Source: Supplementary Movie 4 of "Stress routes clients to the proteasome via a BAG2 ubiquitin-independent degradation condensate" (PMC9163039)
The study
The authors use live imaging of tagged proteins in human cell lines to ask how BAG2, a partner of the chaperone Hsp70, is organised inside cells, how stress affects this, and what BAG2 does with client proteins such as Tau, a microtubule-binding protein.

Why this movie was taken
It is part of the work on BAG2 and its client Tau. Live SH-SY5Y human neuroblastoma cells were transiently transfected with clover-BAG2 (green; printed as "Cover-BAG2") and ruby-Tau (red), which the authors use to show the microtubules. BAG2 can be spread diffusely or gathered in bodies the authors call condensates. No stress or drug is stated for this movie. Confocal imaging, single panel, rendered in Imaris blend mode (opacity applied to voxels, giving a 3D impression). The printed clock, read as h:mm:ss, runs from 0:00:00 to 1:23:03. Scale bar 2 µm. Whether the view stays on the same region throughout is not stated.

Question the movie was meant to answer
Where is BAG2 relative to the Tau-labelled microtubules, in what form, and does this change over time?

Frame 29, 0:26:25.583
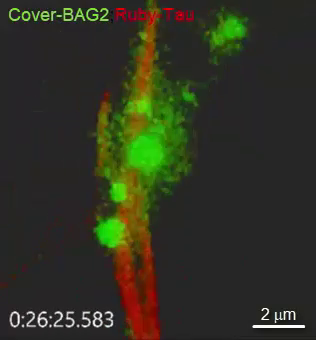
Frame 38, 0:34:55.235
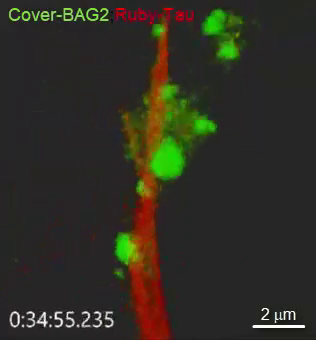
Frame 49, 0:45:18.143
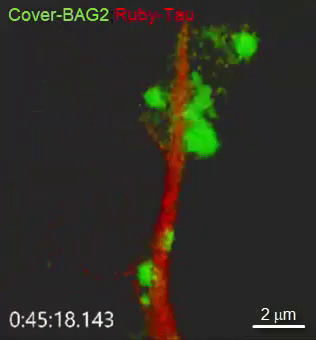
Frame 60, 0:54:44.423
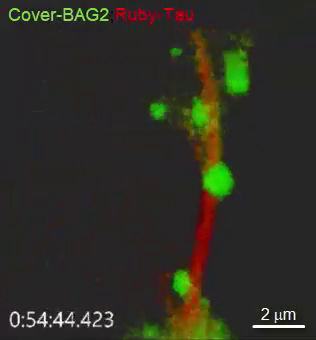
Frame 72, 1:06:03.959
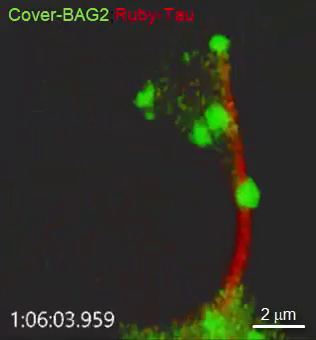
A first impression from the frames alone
The largest body shrinks while smaller bodies nearby persist, the reverse of simple coarsening. Seen: the largest body falls steadily in diameter from well over 1 µm to about 0.9 µm, staying round and sharp-edged. A far body stays near 1 µm and a small body at the bundle tip becomes more distinct. Established: droplets sharing one dilute pool should coarsen, with large ones growing at the expense of small ones. Inference: the bodies may not share a pool (compartments separated along the narrow bundle), the largest may be actively dissolved or consumed, or it may move in depth or bleach. A slow, selective loss could report local BAG2 turnover or client processing.

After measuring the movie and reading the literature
Two BAG2 droplets shrink; reverse coarsening not shown
The largest BAG2 droplet beside a Tau-labelled bundle loses about half its visible area, but in steps, and one smaller droplet shrinks as well, so this one rendered movie gives no sound evidence that large droplets feed small ones, and why they shrink is untested.

The tests that would settle this (summed intensity in raw volumes, depth and bleaching correction, exchange between bodies, inhibitors, a second cell) cannot be run on this movie. The one mechanism test I could run went against my own first reading.

What is seen. The largest BAG2 body beside the Tau bundle goes from 1.27 to 0.88 µm across between 34 and 68 minutes, at every threshold tried. The fall is stepped, not steady: fast before 34 minutes, flat to 52, fast to 62, then slow. Of three bodies followed, two shrink. The lower, smaller one lost about three quarters of its area between 21 and 41 minutes, more in proportion than the largest. The far body is 0.75-0.87 µm until 52 minutes, then apparently merges with a neighbour, so it is not one persisting body. Only 42 frames are distinct.

What favours the first reader. Between 52 and 60 minutes the largest body shrinks while the lower one holds, and the far cluster gains area. But cluster bodies merge, overlap and arrive, so transfer is not shown, and at 21-41 minutes the order is the opposite.

What is untested: the cause. I had preferred dissolution as surrounding dilute BAG2 is lost, because haze and size fall together (rho 0.96 and 0.75). Both trend with time, however. Step-to-step changes are unrelated in two of two bodies, the largest does not shrink faster at low haze, and the lower body shrinks fastest when haze is high. This fits better with haze, depth or rendering changing apparent size, which I now put first at about 45%. Against that, the largest body still shrinks after most haze has gone, with a bright peak and sharp edge. Real dissolution remains possible (about 30%). Bleaching (about 15%) is not excluded: bundle red drops by roughly a tenth and dips at frame 80, although peak green rises.

Other movies. None of four shows it. In Movie 1 one isolated body roughly keeps its size and another loses about 20% before fusing, a weak control from a deconvolved movie of another cell.

Source paper. It uses the movie for alignment on microtubules and shows merging there in Supplementary Fig. 9b; Supplementary Fig. 10 has no such time course. The decline is not reported. Nearest is the source paper itself, which reports fusion, exchange and dissolution of these condensates; reverse ripening is proposed for BRD4 foci and local dissolution is known for P granules. What is left is a decline of two bodies in one rendered view, most simply explained as apparent size change, and not evidence of reverse coarsening.

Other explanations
1. Real dissolution as dilute BAG2 is lost, about 30%. For: haze and size decline over the same hour; the smaller body loses proportionally more at 21-41 min; the fall at 52-60 min coincides with the last haze going. Against: a check, above; plateau at 34-52 min while haze falls from 34 to 13.
2. Bleaching, about 15%. For: with a saturated display, dimming would appear as area loss at constant brightness; peak bundle red falls from about 150-165 (37-48 min) to 130-145 later, with dips to about 90 at frame 80. Against: peak green in the largest body rises from about 217 to 227; an isolated body in Movie 1 does not shrink (other cell and settings, deconvolved). The green region entering from below may not have been exposed before.
3. Active transfer from large to small, or selective turnover or client degradation, about 7%. For: 52-60 min. Against: the smaller body loses more at 21-41 min; gains coincide with merging and arrivals. Degradation is not measured by anything in the movie.
4. Fission or shedding, about 3%. Frame 49 (1246 px, then 900, 760) fits transient overlap.

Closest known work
Nearest: PMC9163039 (source, opened): same movie, fusion, FRAP exchange and condition-driven dissolution of BAG2 condensates. Left as new: only that 2 followed bodies in one untreated cell decline in visible size, cause unknown. PMC13642436 is not cited; the BAG2 follow-up is PMC13142436 (opened, passages): fusion and fission, BAG2 with Tau; no size decline in the passages read. PMC13643503 (opened, passages): reverse ripening proposed for BRD4 foci from size distributions and simulation; different protein, no tracked shrinking body. PMC4296509 (opened, passages): P granules dissolve preferentially in one part of the worm zygote; known kinase control, different system. PMC11733949 (opened, passages): destabilised condensates in vitro swell or shrink. PMC8217494 (abstract only): active droplets resist ripening in vitro.

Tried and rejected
Undersaturation as preferred cause: withdrawn after a check. "Bodies stop shrinking near the cell body": dropped, since the lower body stops at about 41-45 min and the largest at about 66-68 min without a measured link to the green region. Volume proxy for transfer: largest loses 1.15 to 0.39 µm³, others gain 0.33 to 0.86; not a mass balance because bodies merge, overlap and enter, and the display is near saturation. Late regrowth at frames 81-89: confounded by the green region and scale bar. Tests needed but not possible here: summed intensity in raw volumes, depth correction, bleaching correction, FRAP or photoconversion between bodies, proteasome or Hsp70 inhibition, a second cell.

